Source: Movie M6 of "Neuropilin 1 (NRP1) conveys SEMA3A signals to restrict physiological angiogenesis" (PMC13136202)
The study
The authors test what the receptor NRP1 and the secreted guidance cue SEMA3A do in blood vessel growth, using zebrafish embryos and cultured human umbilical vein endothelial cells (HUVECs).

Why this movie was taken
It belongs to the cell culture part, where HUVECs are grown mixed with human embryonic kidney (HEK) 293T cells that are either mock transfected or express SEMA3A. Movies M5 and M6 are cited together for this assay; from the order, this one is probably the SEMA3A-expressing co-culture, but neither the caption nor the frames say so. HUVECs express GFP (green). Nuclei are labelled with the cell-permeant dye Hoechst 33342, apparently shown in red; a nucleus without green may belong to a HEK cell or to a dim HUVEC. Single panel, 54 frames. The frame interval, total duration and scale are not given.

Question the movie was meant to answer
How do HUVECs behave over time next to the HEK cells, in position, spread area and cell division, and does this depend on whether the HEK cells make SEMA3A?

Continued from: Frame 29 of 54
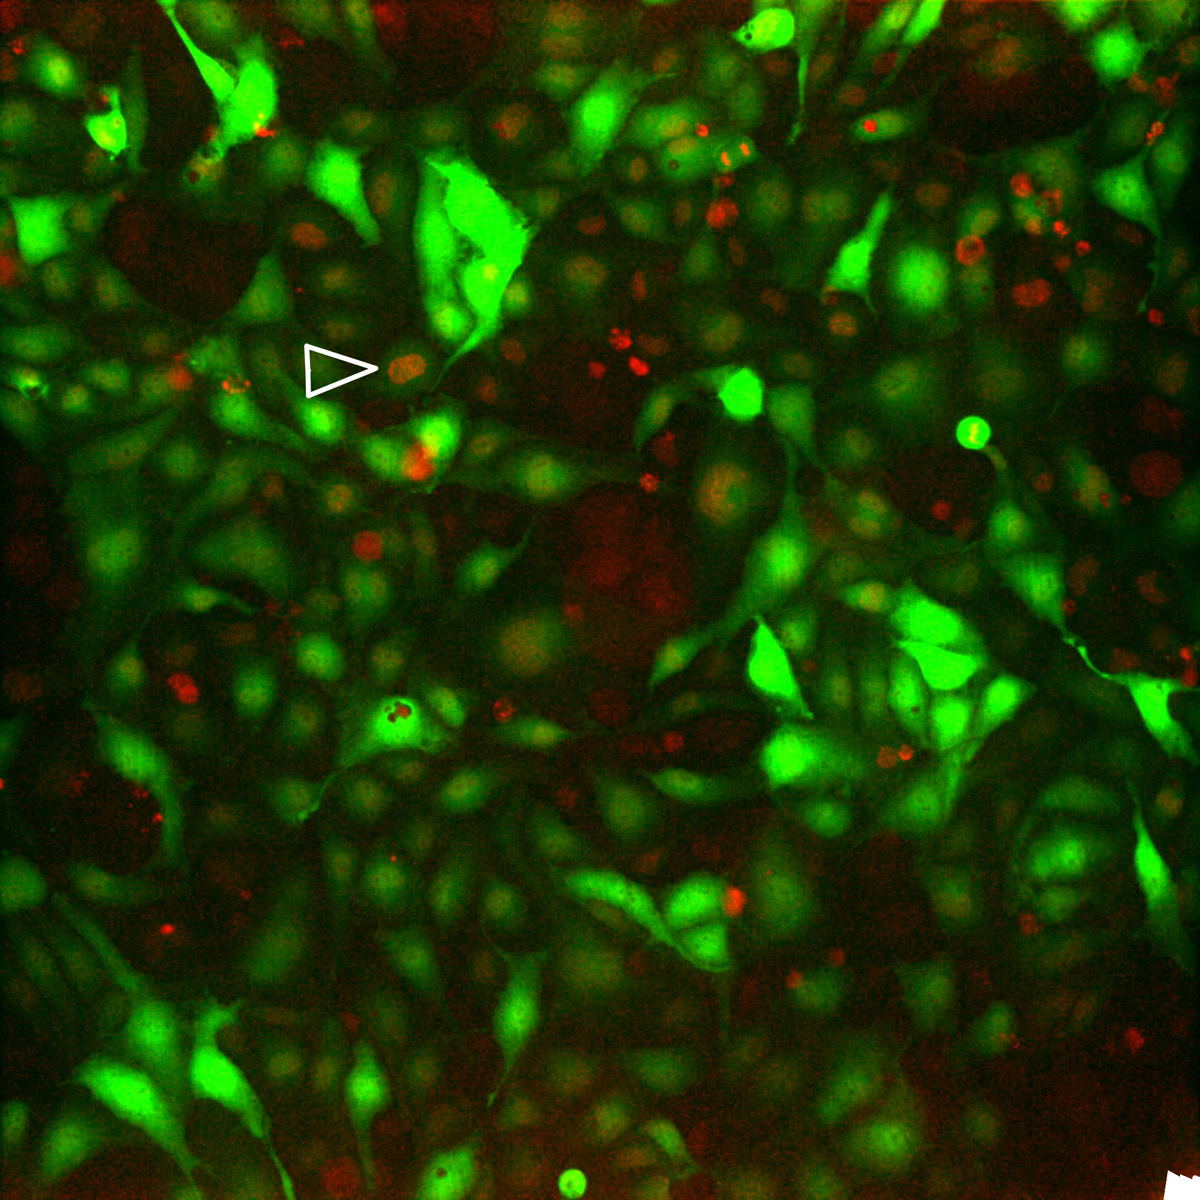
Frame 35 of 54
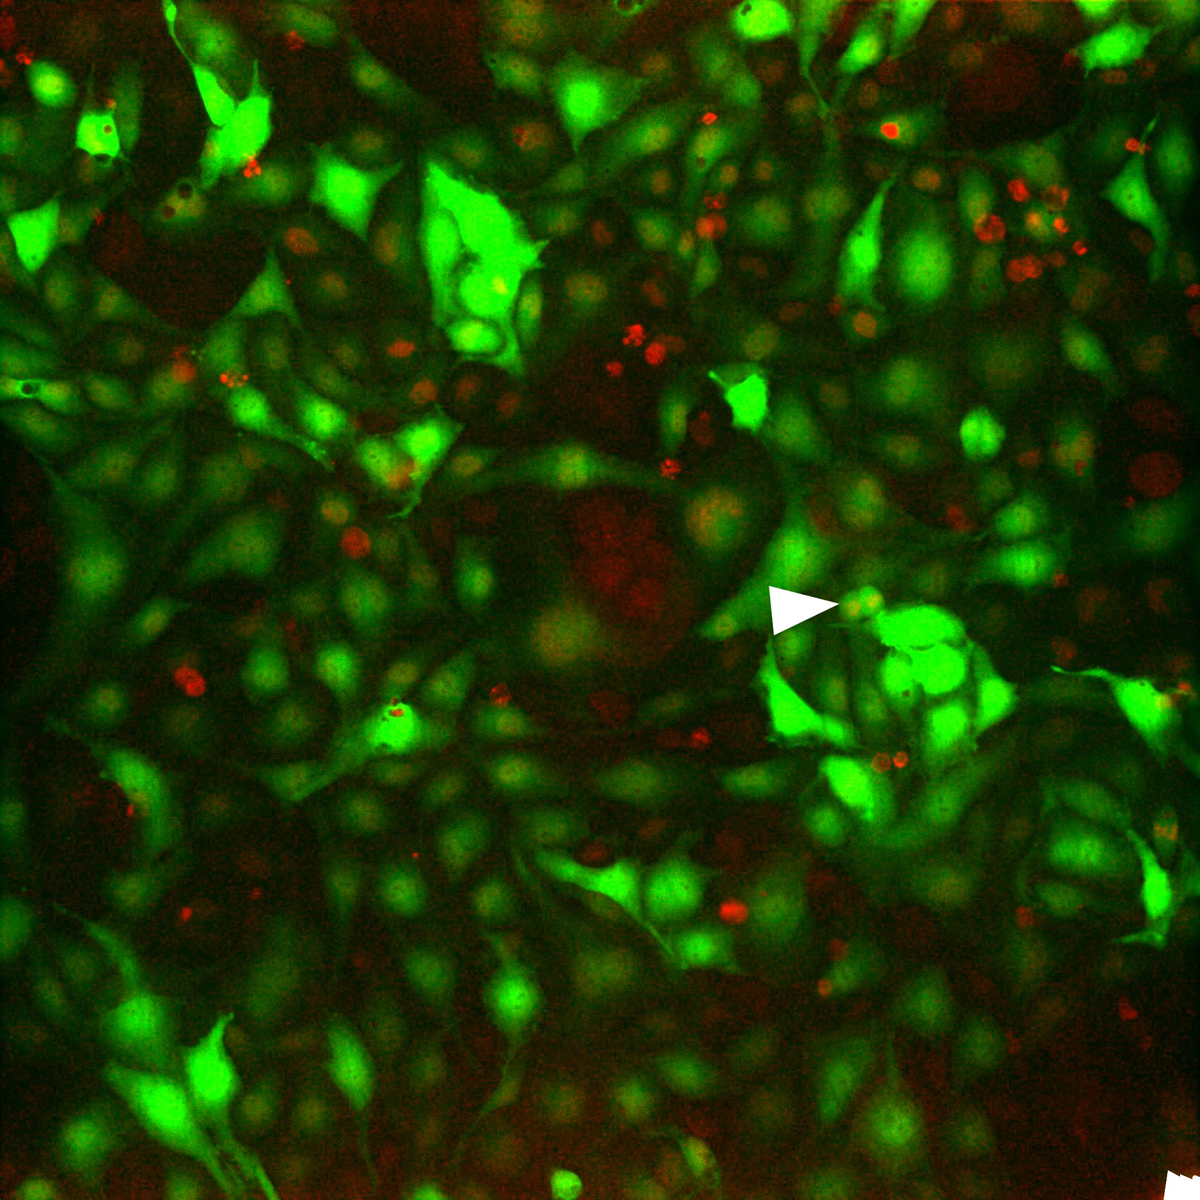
Both cell populations are probably still proliferating. At the edge of the compact cluster, the HUVEC now marked by the filled arrowhead rounds up, aligns its chromatin into a metaphase bar for about two frames, then separates into two daughters that begin to flatten while touching the cluster. The GFP-dim cell marked by the open arrowhead, undivided in my last note, also splits its Hoechst signal into two nuclei. The differing arrowheads suggest the authors are contrasting HEK and HUVEC divisions, though its identity remains unproven.

The metaphase ball divides by the next frame, but its daughters stay compact side by side five frames later, slower to spread than earlier pairs. One pair cannot tie this to SEMA3A. One bright rounded HUVEC re-spreads with short spikes and no visible division, so rounding is not always mitotic.

The giant faint nucleus now resolves into several rounded Hoechst bodies, so its territory holds either a multinucleate cell or several cells. HUVECs still line it, so there is no general retreat. Elsewhere, one HUVEC beside the cluster extends a new arm while a neighbour retracts its lamella and compacts.

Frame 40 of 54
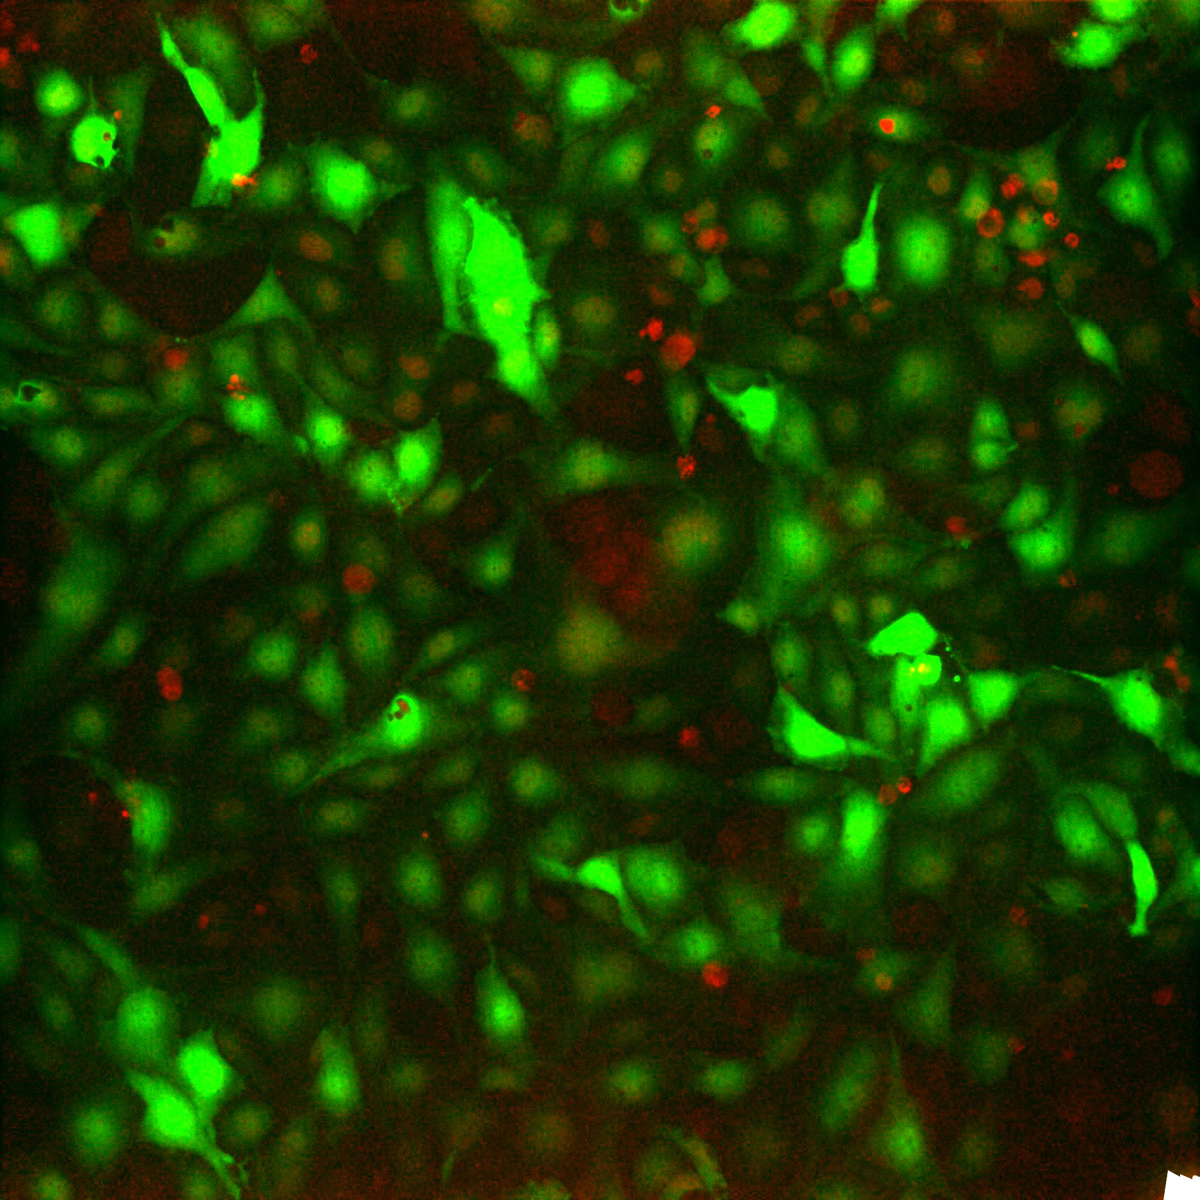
Division remains common among GFP-dim and GFP-negative cells, but the compact HUVEC cluster now loses a member. One of its bright cells becomes lumpy, its Hoechst signal condenses into a bright spot, and it shrinks while shedding GFP-filled puncta. This is probably apoptotic blebbing, with caspase-driven contraction breaking up the cell; blebbing mitosis is less likely. The cluster loosens around it and an upper neighbour flattens into a wedge, so death may open the cluster here as much as repulsion. SEMA3A can promote endothelial apoptosis through NRP1 in irradiated bone marrow (PMC8635308), but one death here cannot be assigned to it.

The arrowhead-marked daughters separate and flatten beside it, as earlier pairs did. The slow pair of bright daughters, compact for about eight frames after dividing, only now elongates and puts out a first spike. Two GFP-dim cells, one beside a tapered HUVEC and one near the culture's edge, segregate chromosomes. Among the Hoechst-bright bodies, a GFP-negative cell, probably HEK, passes from metaphase bar to parallel anaphase plates by the next frame.

Beside the giant nucleus, the spindle breaks its long tail, leaving a remnant, while the facing cell broadens after losing its pointed process. Near the large upper cluster, a dim HUVEC carrying GFP-excluding pockets moves into or over a sharply bordered GFP-poor territory, so that border is not absolute.

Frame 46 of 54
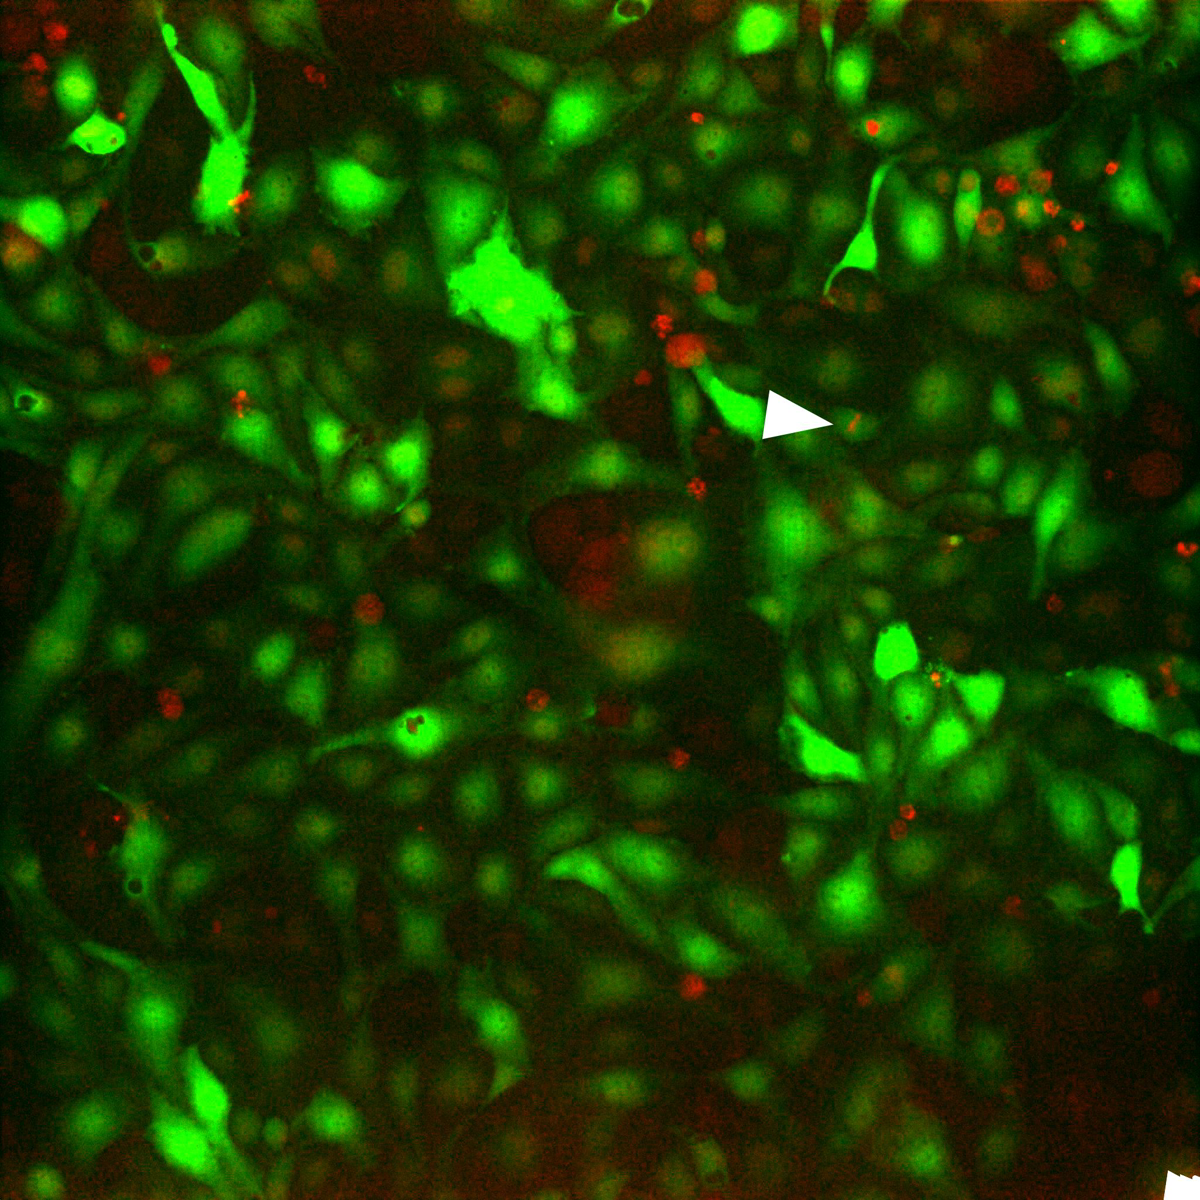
The dying cell at the compact HUVEC cluster now loses its membrane integrity. It persists as a smooth GFP ball with bright Hoechst clumps for about five frames, then loses nearly all its GFP within one frame, leaving the clumps behind. Sudden leakage of cytosolic GFP fits secondary necrosis after apoptosis and argues against blebbing mitosis. The cluster stays joined, although its upper wedge-shaped cell contracts to a compact oval.

HUVECs keep cycling. A dim, flat cell marked by the filled arrowhead rounds up, brightens in GFP, forms a metaphase bar and separates its chromatin within about three frames. Two unmarked GFP-positive cells do the same over the same frames, one beside bright HUVECs at the lower margin and one near the Hoechst-bright bodies. These are probably dim HUVECs whose GFP signal concentrates as they thicken, so weak GFP does not by itself indicate a HEK cell. A further marked cell now shows a metaphase-like bar.

Beside the giant-nucleus territory, two large GFP-positive cells with big nuclei press in or spread over it, leaving a smaller bare zone around the faint nuclei. HUVECs are therefore gaining ground there. In the large upper cluster, the bright cell withdraws its upper end and becomes spiky, probably through actomyosin contraction around remaining adhesions, so retraction is still local.

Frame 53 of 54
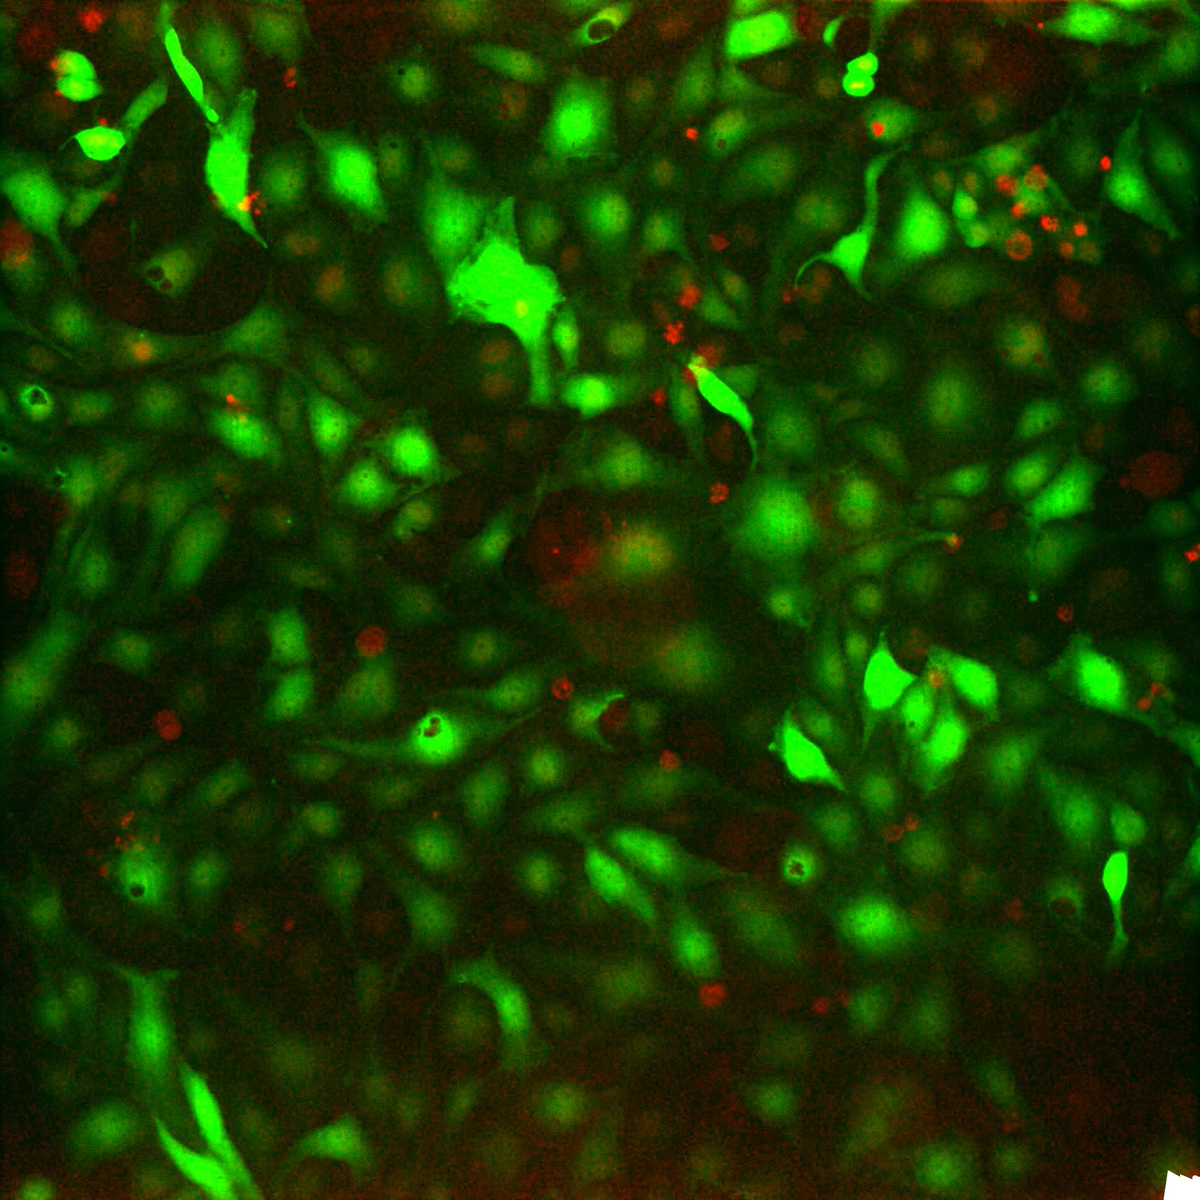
The HUVECs end much as they have behaved throughout, dividing and exchanging adhesions without a general retreat. The marked GFP-dim cell enters anaphase by the next frame, its metaphase bar becoming two plates. Three brighter HUVECs along the upper side also round up and split, and one at the edge of the view forms a metaphase bar. The daughters beside the Hoechst-bright bodies are already flattening, the pair in the upper corner is just losing its round outline, and the latest pair is still two touching balls.

The compact cluster's upper cell re-spreads from an oval into a triangle with a trailing point, so its contraction was reversible. Its neighbours stay joined around the dead cell's chromatin clumps.

Below the cluster, a dim HUVEC forms a bright rim around a GFP-excluding pocket at its edge within one frame, and the pocket then lies centrally. This cup-to-pocket sequence strengthens the case for engulfment, though a vacuole is possible.

Sharply bordered GFP-poor territories persist, so local exclusion remains plausible, but they have not spread. Without the mock co-culture for comparison, none of this can be assigned to SEMA3A.

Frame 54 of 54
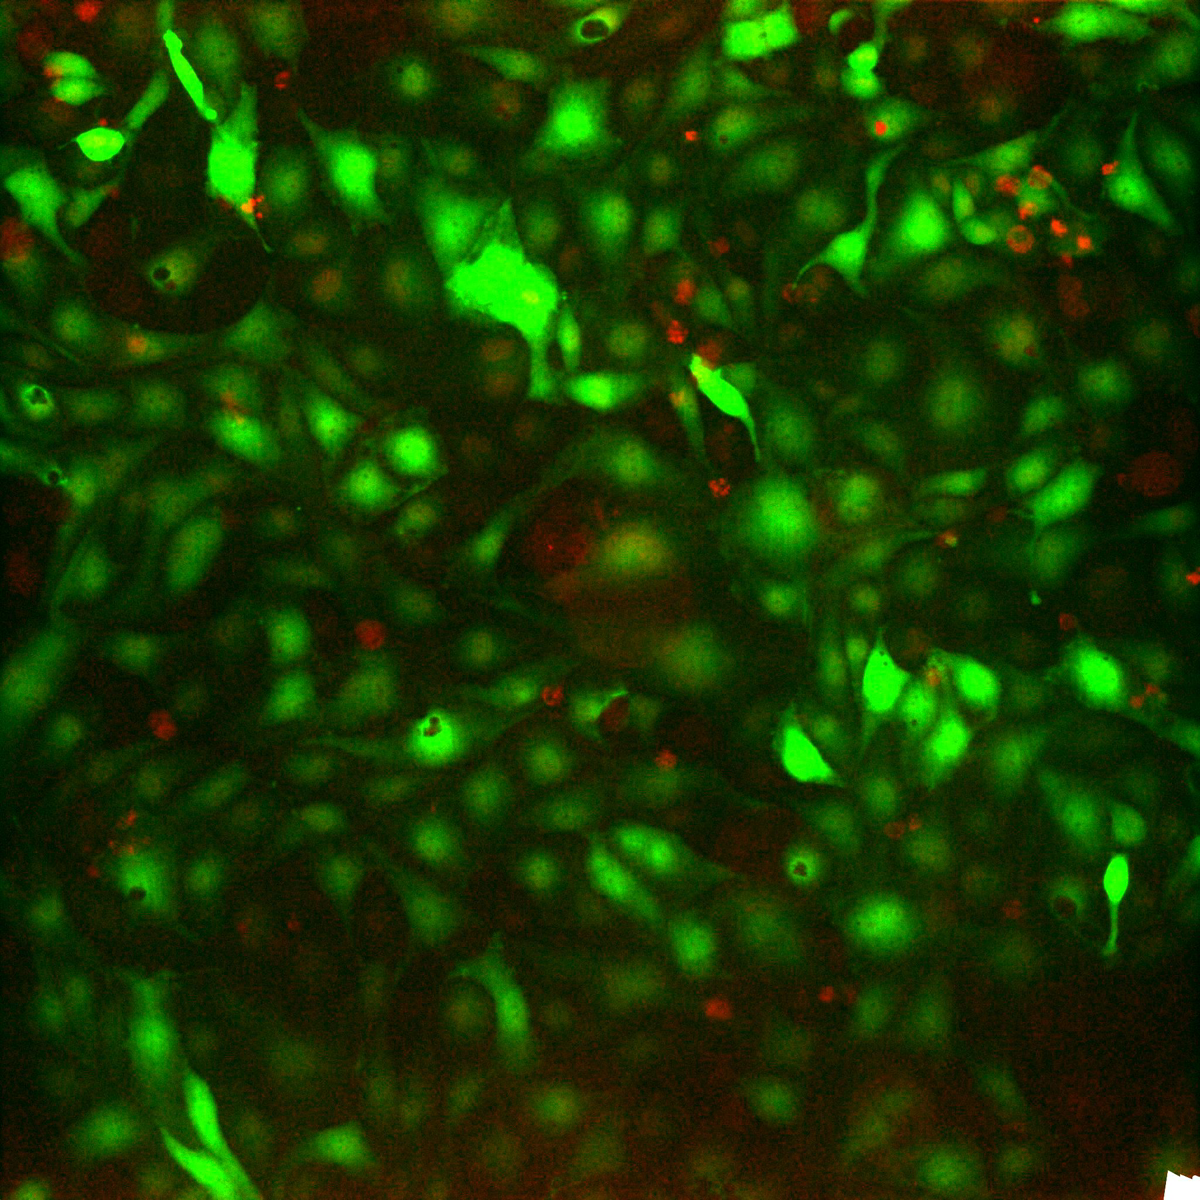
The HUVECs change little in this last interval, but the newest daughters are starting to rebuild adhesions. Near the top edge, the latest pair turns from touching balls into less regular, unequal shapes, and the pair in the upper corner goes on flattening, with a clearer border between its cells. Another bright HUVEC mass at the top edge now shows a cleft. No rounding or chromosome separation came before it, so two adjacent or overlapping cells drawing apart fit better than new daughters.

Above the giant faint nuclei, a HUVEC's process that had already reached the spindle below now broadens along the territory's edge, so endothelial cells still extend there. The compact cluster stays joined.

Across the movie, HUVECs divide, re-spread and sometimes die without general collapse. That argues against strong, uniform repulsion, but a weaker or local SEMA3A effect on spread area or division rate would need counts against the mock co-culture, with HEK cells identified.

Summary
HUVECs hold position and shape through integrin adhesions, actomyosin tension and junctions with neighbours. In other work, SEMA3A acting through NRP1, plexin-A1 and plexin-A4 inactivates integrins and collapses the actin cytoskeleton (PMC6387194). Here the HUVECs stay a living, dynamic population across all 54 frames. They divide from the start: two by frame 7, five by frame 18, and about 20 clear divisions in cells with at least dim GFP by frame 53. At least two cells without visible GFP, probably HEK, also divide (frames 19 to 20 and 37 to 38). Several of the sharpest contractions are mitotic rounding, and most daughters re-flatten within about two to four frames. Death is rarer: three small bright cells burst by frame 7, and one member of the compact cluster probably undergoes apoptosis around frame 38 and loses its GFP between frames 45 and 46. Between divisions the HUVECs crawl, lose tails and extend new arms, even along the giant-nucleus territory, where large GFP-positive cells move in after about frame 38. By frame 54 HUVECs remain throughout the culture, with adhesions turning over and no general collapse. The interval is unknown, so these rates cannot be given per hour.

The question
The movie answers it partly. It shows that HUVECs beside GFP-poor cells keep migrating, spreading and dividing. Retraction is local and often reversible, so strong, uniform repulsion is unlikely. Sharply bordered GFP-poor territories are present from frame 1 and could reflect earlier local repulsion or physical exclusion. They do not grow: measured against the median GFP of each frame, the GFP-poor share of the field falls from about 28% to 21%, although rising GFP haze may account for part of this. One dim HUVEC enters or overlies the upper-left territory from about frame 36. Net spread area of single cells cannot be judged by eye, because GFP rises and dim cells become easier to see. Dependence on SEMA3A is not answered. The companion movie of this assay also shows sharp GFP-poor territories and dividing HUVECs, so neither feature alone marks SEMA3A; its GFP-poor share falls less, from about 29% to 26%. Which of the two is the mock culture is unconfirmed, HEK cells are unmarked, and each is a single field.

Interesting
First, HUVECs may clear dead neighbours, as endothelial cells are known to take up apoptotic debris (PMC4859537). The best case is a Hoechst-bright body that lies bare at frame 13, is ringed by a dim HUVEC's GFP at frame 14, and stays with that cell to frame 54. Others hold GFP-excluding pockets, some with Hoechst-positive bodies. Confidence is moderate, since vacuoles or overlying debris are possible. A pH-sensitive debris dye, LAMP1 labelling and confocal sections would test it.

Second, the giant faint nucleus and its GFP-poor surroundings may belong to a polyploid or multinucleate HEK cell whose bulk shapes nearby HUVEC paths. By about frames 30 to 34 it resolves into several rounded Hoechst bodies, so it may be several cells, and its bare zone then shrinks. Confidence is low. Membrane and HEK markers, with DNA quantification, would resolve this.

Third, daughters differ in how quickly they re-spread: about two frames for most early pairs, but about eight to ten for the pair born at frame 30, which elongates only from frame 38. Local crowding or SEMA3A could slow re-adhesion. The difference is visible, but its cause is unknown. Post-mitotic spreading could be timed in mock, SEMA3A and NRP1-depleted cultures, with distance to marked HEK cells measured.

